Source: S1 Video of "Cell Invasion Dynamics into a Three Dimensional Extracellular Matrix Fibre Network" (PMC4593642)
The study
The authors build a computational model of how filopodia and whole cells enter a 3D network of collagen fibres, and compare it with live confocal imaging of human umbilical vein endothelial cells (HUVECs) in collagen I gels in microfluidic devices.

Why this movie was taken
It is an experimental recording of one filopodium, used to examine how its tip behaves over time. The matching supplementary figure says the HUVECs were transfected with RFP (red) and that 0.2 µm fluorescent beads were embedded in the gel; the round red spots are presumably these beads. The source of the grey background is not stated for this movie. The white sphere and thin line appear to be the tracking software's tip marker and its path; the line is coloured by time (bar at lower right) and the full path is drawn from the first frame. Single view, with a small overview inset at upper right. 50 frames, about 20 s apart judging from the printed clock (about 16 min). Scale bar 3 µm. Gel pH is not stated.

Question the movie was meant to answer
How does the position of the filopodium tip change over time in the collagen gel?

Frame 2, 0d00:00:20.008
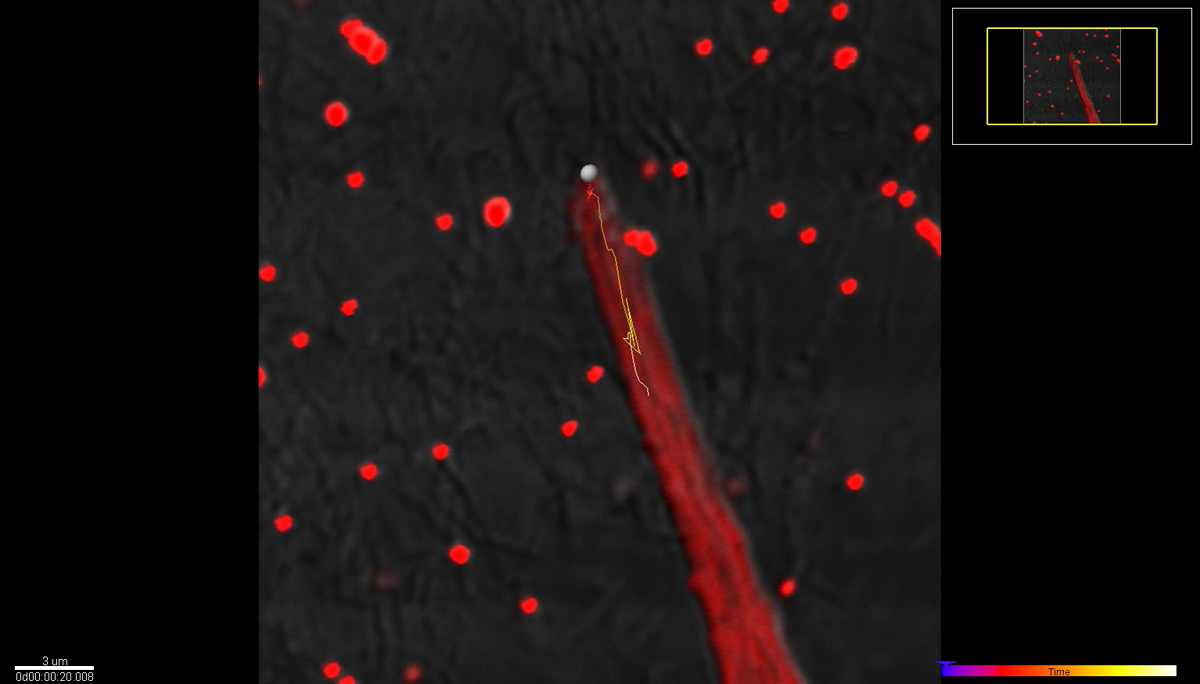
A human umbilical vein endothelial cell is holding a long protrusion out into a collagen I network. Its RFP-filled shaft runs at least 20 µm to the tip, with the cell body out of view. At roughly 1.5 to 2.5 µm across, it is far thicker than a classical filopodium (0.1–0.3 µm in other work), so it may be a bundle or a broader invasive extension. Lengthwise streaks in the shaft suggest cytoskeletal bundles or organelles excluding RFP, though neither is labelled.

In such protrusions, actin polymerisation generally pushes the tip forward, while rearward actin flow and myosin II contraction pull it back. Integrin adhesions to collagen couple that pull to the matrix, and fibres can also block the tip. Advance, stalling or retraction depends on this balance, which following the tip is meant to probe. The embedded beads can report gel deformation; the faint wavy background may be collagen, but its source is not stated.

At 20 s the protrusion is extended and nearly straight, tapering to a dimmer, blunt tip that holds less RFP or lies partly out of focus. One frame cannot show whether it is advancing or pulling. The pre-drawn track, however, runs about 9 µm back along the shaft with a zigzag past its middle, forecasting an uneven net retraction.

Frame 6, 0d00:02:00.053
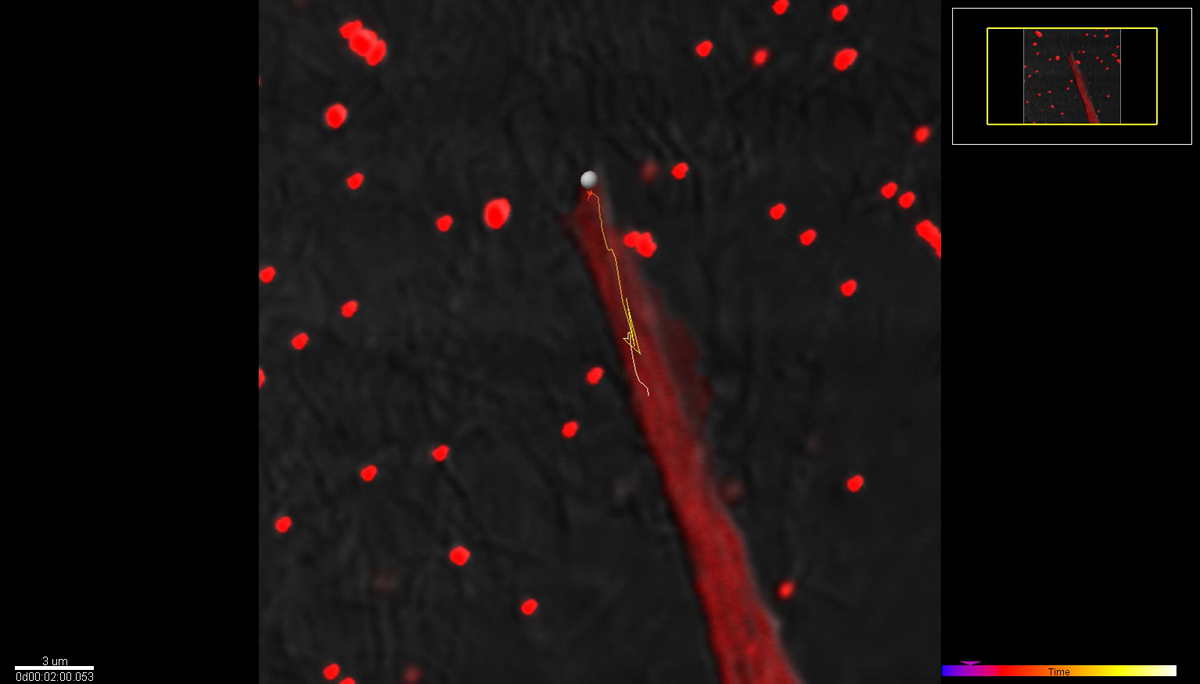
The endothelial cell is remodelling the side of its protrusion while the tip stays almost stalled. The tip slips back only about 0.2 µm in 100 s, part of which is a small drift shared by the beads, so pushing and pulling are nearly balanced or adhesions are still holding it.

Midway along the shaft, the cell puts out a dim lateral flap by 1 min. The flap has largely faded 20 s later, then by 2 min is back and larger, reaching about 1 µm outward along several micrometres. Its weak RFP signal suggests a thin layer of cytoplasm, and its ragged edge and fast turnover fit an actin-driven ruffle or small lamellipodium, probably Arp2/3-based. A pressure-driven bleb, or a sheet tilting through the focal plane, remains possible.

The tip also develops a small sideways corner, perhaps where membrane catches on matrix. Nearby beads show no obvious displacement beyond the shared drift, giving no sign of strong local pulling on the gel.

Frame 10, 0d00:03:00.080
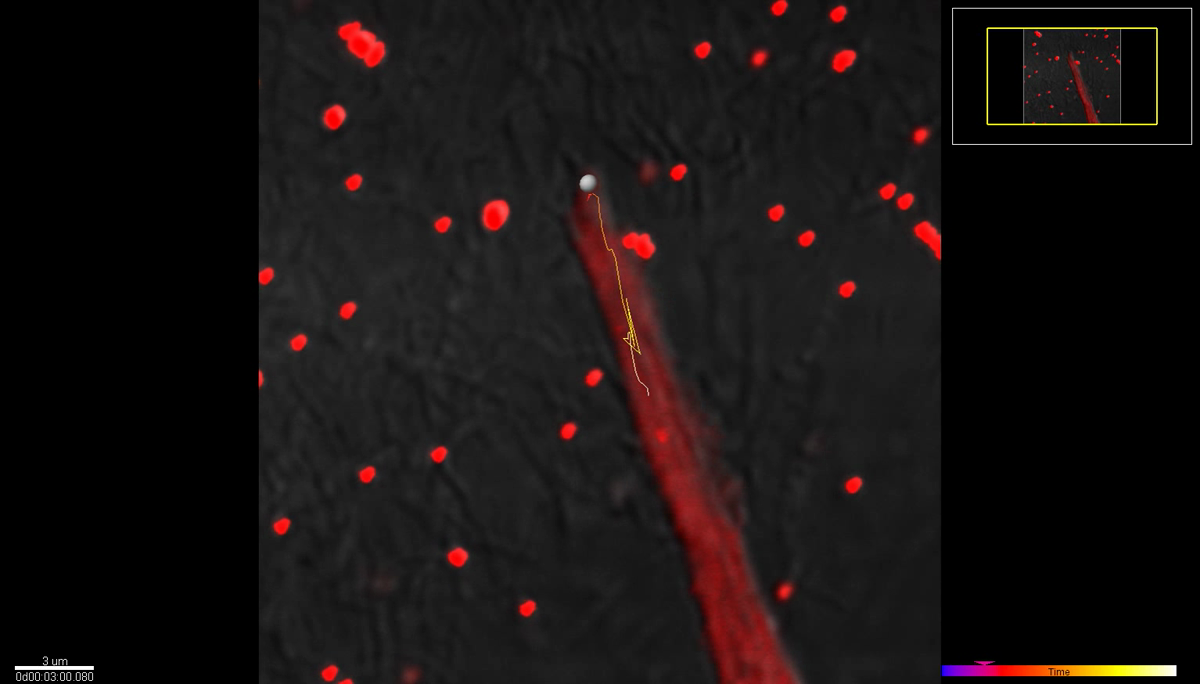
The endothelial cell has withdrawn its large side flap while the tip remains essentially stalled. The tip moves back only about 0.1 µm once the drift shared by the beads is removed, so collapse of the flap was not accompanied by any marked shaft retraction.

Most of the flap is gone by 2 min 20 s, when two smaller, dim fringes already show, one nearer the tip and one nearer the cell body. Both swell by 2 min 40 s, and by 3 min only a faint part of the rear one remains. Such short-lived patches fit actin ruffles that push out and withdraw before adhesions stabilise them. Dim gel beads fade over the same minutes, so a focus change may exaggerate their turnover. The sideways corner at the tip has also shrunk, suggesting any hold there was weak.

A bright punctum appears inside the shaft at 2 min 40 s, and one lies about 3.5 µm closer to the tip 20 s later. If it is the same one, its speed of about 0.2 µm/s would suit motor-driven vesicle transport, but these could be two separate vesicles or beads.

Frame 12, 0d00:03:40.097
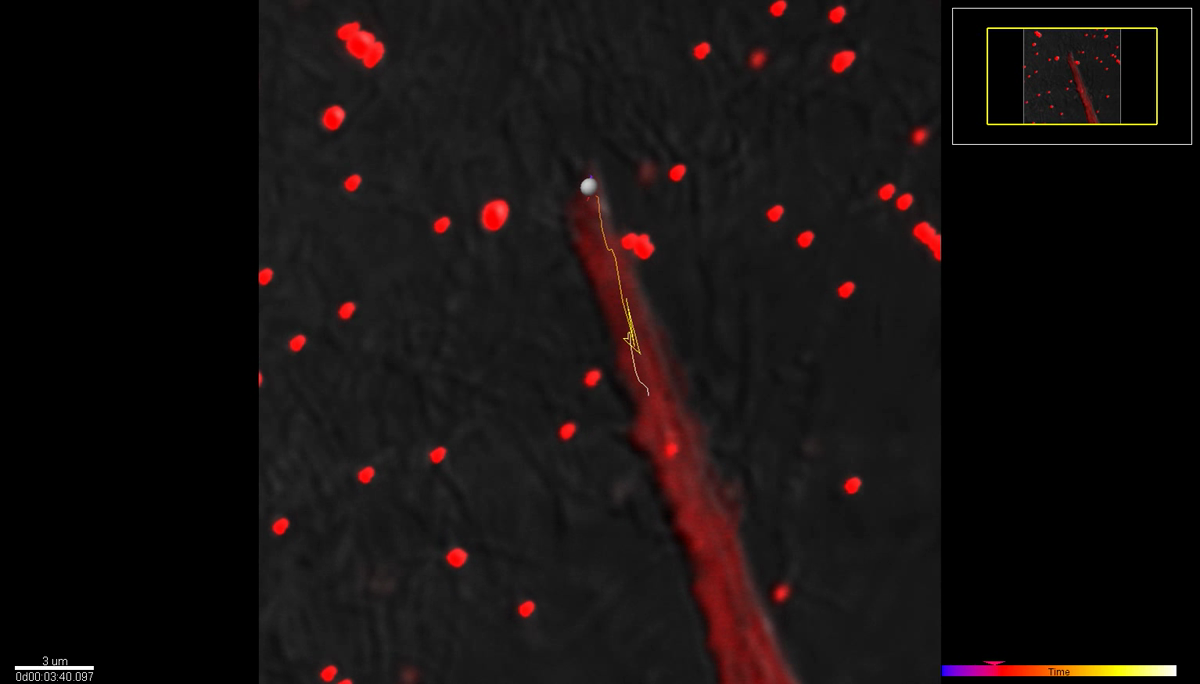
The endothelial cell keeps its tip nearly stationary while its ruffling moves from one flank of the shaft to the other. The tip edges forward about 0.1 µm by 3 min 20 s, then slips back about 0.3 µm by 3 min 40 s. This small jitter, with a net loss of about 0.15 µm, fits pulling that only slightly outweighs pushing, and is close to tracking error.

Midway along the shaft, a dim fringe swells on the flank that ruffled before and then shrinks within 20 s. By 3 min 40 s the opposite flank carries a rounded bulge at about the same level, roughly half a micrometre high. This stretch of shaft may be a local hotspot of actin assembly, perhaps Rac-driven, though a bleb or a ruffle wrapping around the shaft would look similar. Nearer the cell body, a bead beside the shaft moves about 0.1 µm toward it beyond the shared drift, perhaps the first weak traction on the gel.

Several bright puncta lie nearer the cell body at 3 min 20 s, then a single one sits back at mid-shaft. This weakens the earlier suggestion of steady tipward transport: the puncta may shuttle both ways on microtubules, or different vesicles or engulfed beads may be passing through focus.

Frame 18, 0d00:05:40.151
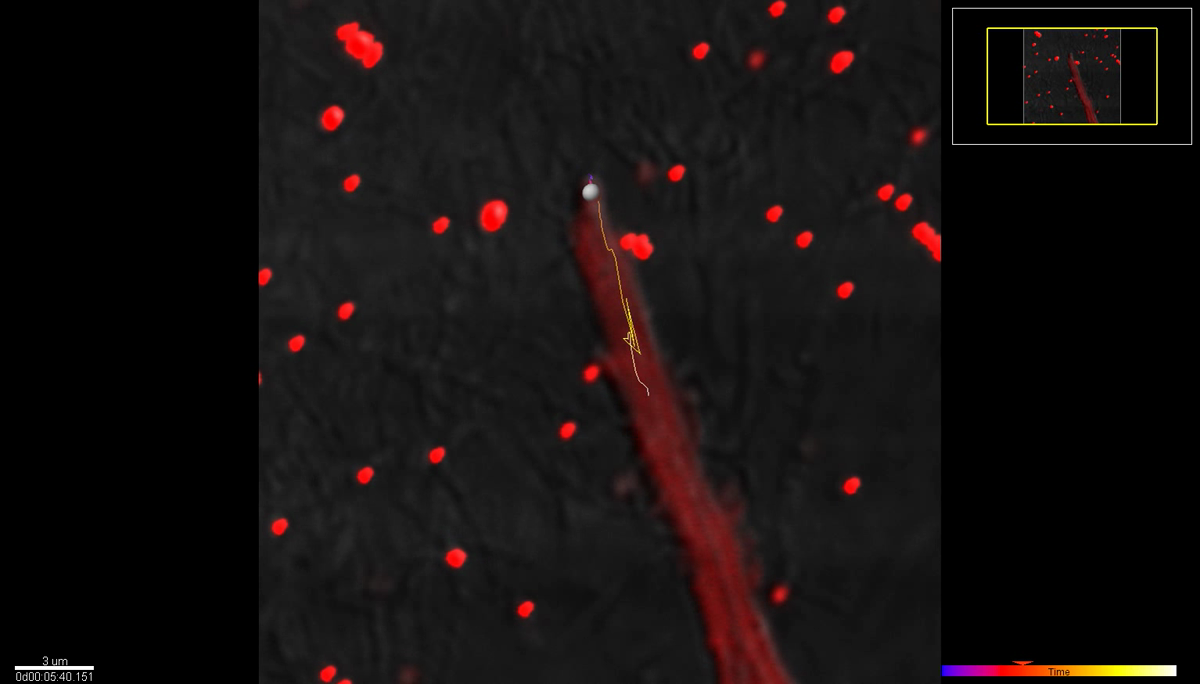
The endothelial cell lets its tip slip back and then partly recover, the clearest stall-and-slip cycle so far. The tip retreats about half a micrometre by 5 min, mostly after 4 min 20 s, then regains roughly half of that by 5 min 40 s. This suggests contraction or weakened adhesion briefly outweighed actin-driven pushing.

Ruffling continues along the shaft. A dim flap on the original flank at 4 min is gone by 5 min, while another widens nearer the cell body until 5 min 20 s and then shrinks. On the opposite flank, a small process reaches a nearby bead by 4 min 20 s, and this stretch still abuts it at 5 min 40 s, outlasting the other ruffles. Contact may have stabilised it.

That bead shifts about 0.15 µm tipward by 5 min and stays there, while its neighbour barely moves. The process may be pushing it, or the matrix may be recoiling after an adhesion let go; simple rearward traction would move it the other way.

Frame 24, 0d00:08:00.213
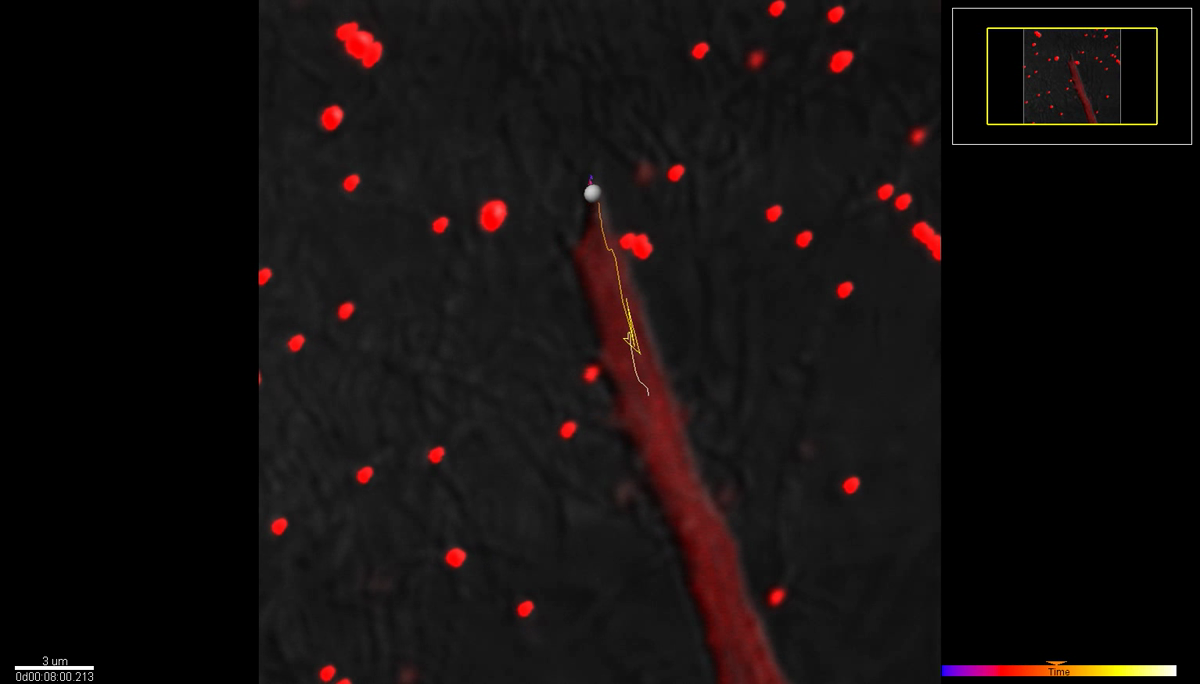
The endothelial cell keeps its tip in place but thins the front of the protrusion behind it. The tip wanders only about 0.2 µm, edging forward at 7 min 20 s and slipping back by 8 min. Meanwhile a shoulder forms from about 6 min 20 s, and by 8 min the broad RFP-filled shaft narrows abruptly about 2 µm behind the tip to a dim, slender neck. Cytoplasm has probably drained rearward while adhesion or snagged membrane still holds the tip, so tip position alone can miss the start of withdrawal; a tilt out of focus could look similar.

Both flanks keep ruffling mid-shaft. A rounded process peaks on one side at 6 min 20 s, another persists opposite from 6 min to 7 min 20 s, and both have largely gone by 8 min. The process beside the contacted bead flattens too, weakening the idea that contact stabilised it.

As the rear flap collapses, the bead beside it shifts about 0.15 µm toward the shaft and cell body, perhaps from weak local traction.

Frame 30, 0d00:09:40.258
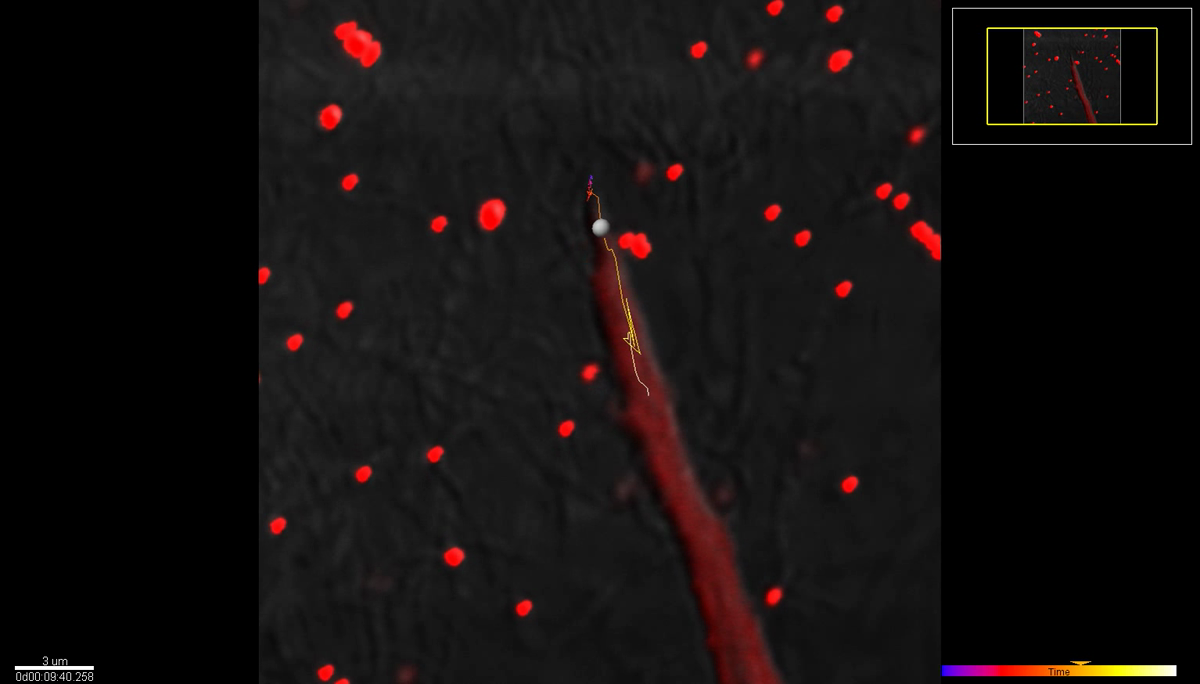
The endothelial cell has begun a clear retraction, ending the long stall. The tip holds until 8 min 20 s, jumps back about half a micrometre in the next 20 s, nearly pauses from 9 min to 9 min 20 s, then slips again. It withdraws roughly 1.4 µm in all. These stop-start steps fit adhesions or collagen snags giving way one after another under myosin II contraction and actin flow, though neither is labelled.

The shaft behind the tip narrows as well: the flank bearing the shoulder draws inward, and the abrupt step becomes a smoother taper. Narrowing before tip movement supports the earlier guess that withdrawal began in the shaft, with cytoplasm draining rearward while the tip was held.

The bead pair about 1 µm from the tip moves only with the shared drift, so the release produced no detectable matrix recoil there; pulling was probably weak or very local. A small mid-shaft bulge persists on one flank while the opposite one fades.

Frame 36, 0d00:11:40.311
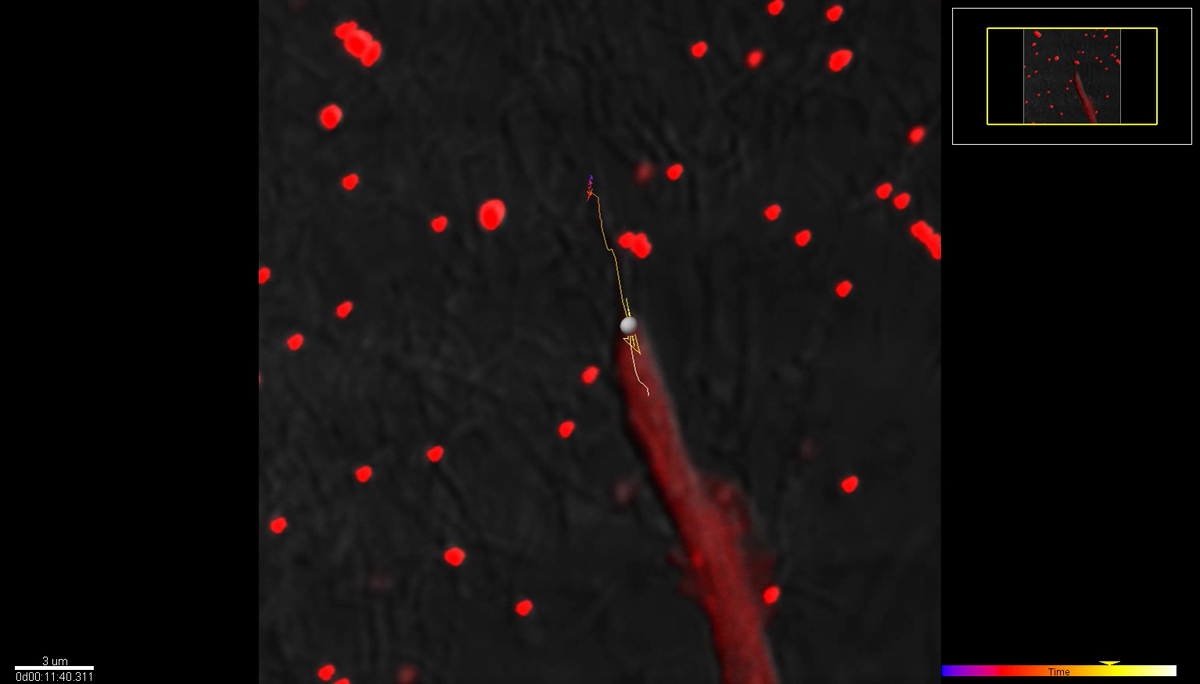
The endothelial cell's stop-start retraction turns into a fast withdrawal, while new protrusions appear nearer the cell body. The tip slips about 0.7 µm by 10 min, slows, and has lost about 1.2 µm by 11 min. It then withdraws about 2.6 µm in the next 40 s, roughly 0.07 µm/s. This acceleration suggests that the last anchorage at the front failed and left contraction or stored tension unopposed. The bead pair the tip passes stays put, so the collagen there shows no detectable recoil, in keeping with weak coupling. The bead once contacted mid-shaft, however, moves back about 0.1 µm toward the cell body.

Meanwhile, a broad, dim RFP-filled flap swells on the rear flank by 11 min, before the fastest slip. By 11 min 40 s it reaches about 1–1.5 µm outward, with smaller ragged processes opposite. Because the flap came first, the final collapse cannot have started it. Actin assembly probably shifted rearward, though cytoplasm displaced by the earlier retraction may help fill it. A bright punctum runs tipward through this region from 11 min to 11 min 40 s, covering about 3.3 µm at a steady 0.08 µm/s. That suits motor-driven vesicle transport, though its identity is uncertain.

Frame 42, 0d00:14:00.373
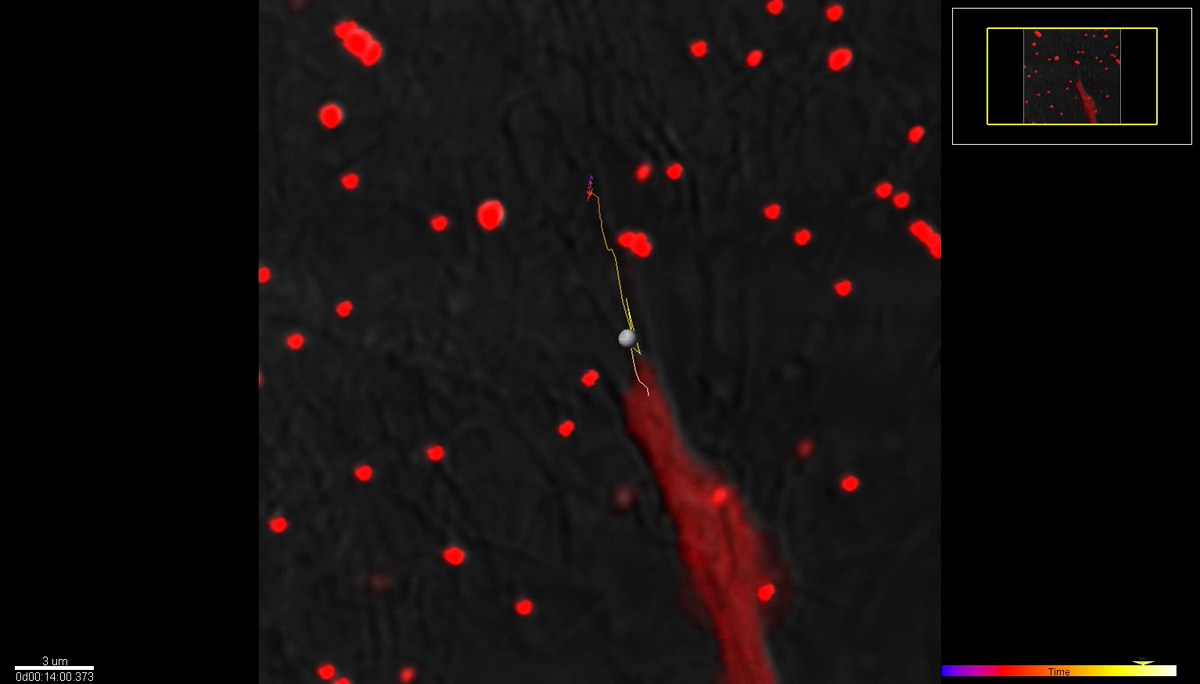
The endothelial cell keeps withdrawing the thick front of its protrusion while building a broad swelling nearer the cell body. The RFP-rich front falls back roughly 1 µm and becomes lopsided, with one side cut back to a shoulder and the other drawn into a narrow point. The tracked tip instead slips about 0.8 µm, jumps forward about 1.8 µm by 12 min 20 s, drops back at 13 min and ends about half a micrometre behind its start. At the jump, a thin, dim RFP process reaches at least 1 µm ahead of the thick front; it was not visible 20 s earlier and has faded by 13 min. A brief filopodial probe fits best, though a retraction fibre passing through focus is possible. As the front draws level with the bead once contacted mid-shaft, that bead moves up to 0.15 µm further toward the cell body, perhaps dragged by it.

The rear flap fills with RFP and merges with the shaft by 14 min, although beads coming into focus suggest part of the brightening is optical. It reaches the rear bead, which shifts about 0.2 µm, mostly toward the shaft. That bead was already being drawn inward before contact and now lies about 0.6 µm nearer the shaft than at the start, so the cell has probably kept up local traction there.

The bright punctum beside the flap is probably a gel bead coming into focus: a dim spot has sat there since the first frames, and other dim beads brighten with it. It is distinct from the punctum that ran tipward earlier.

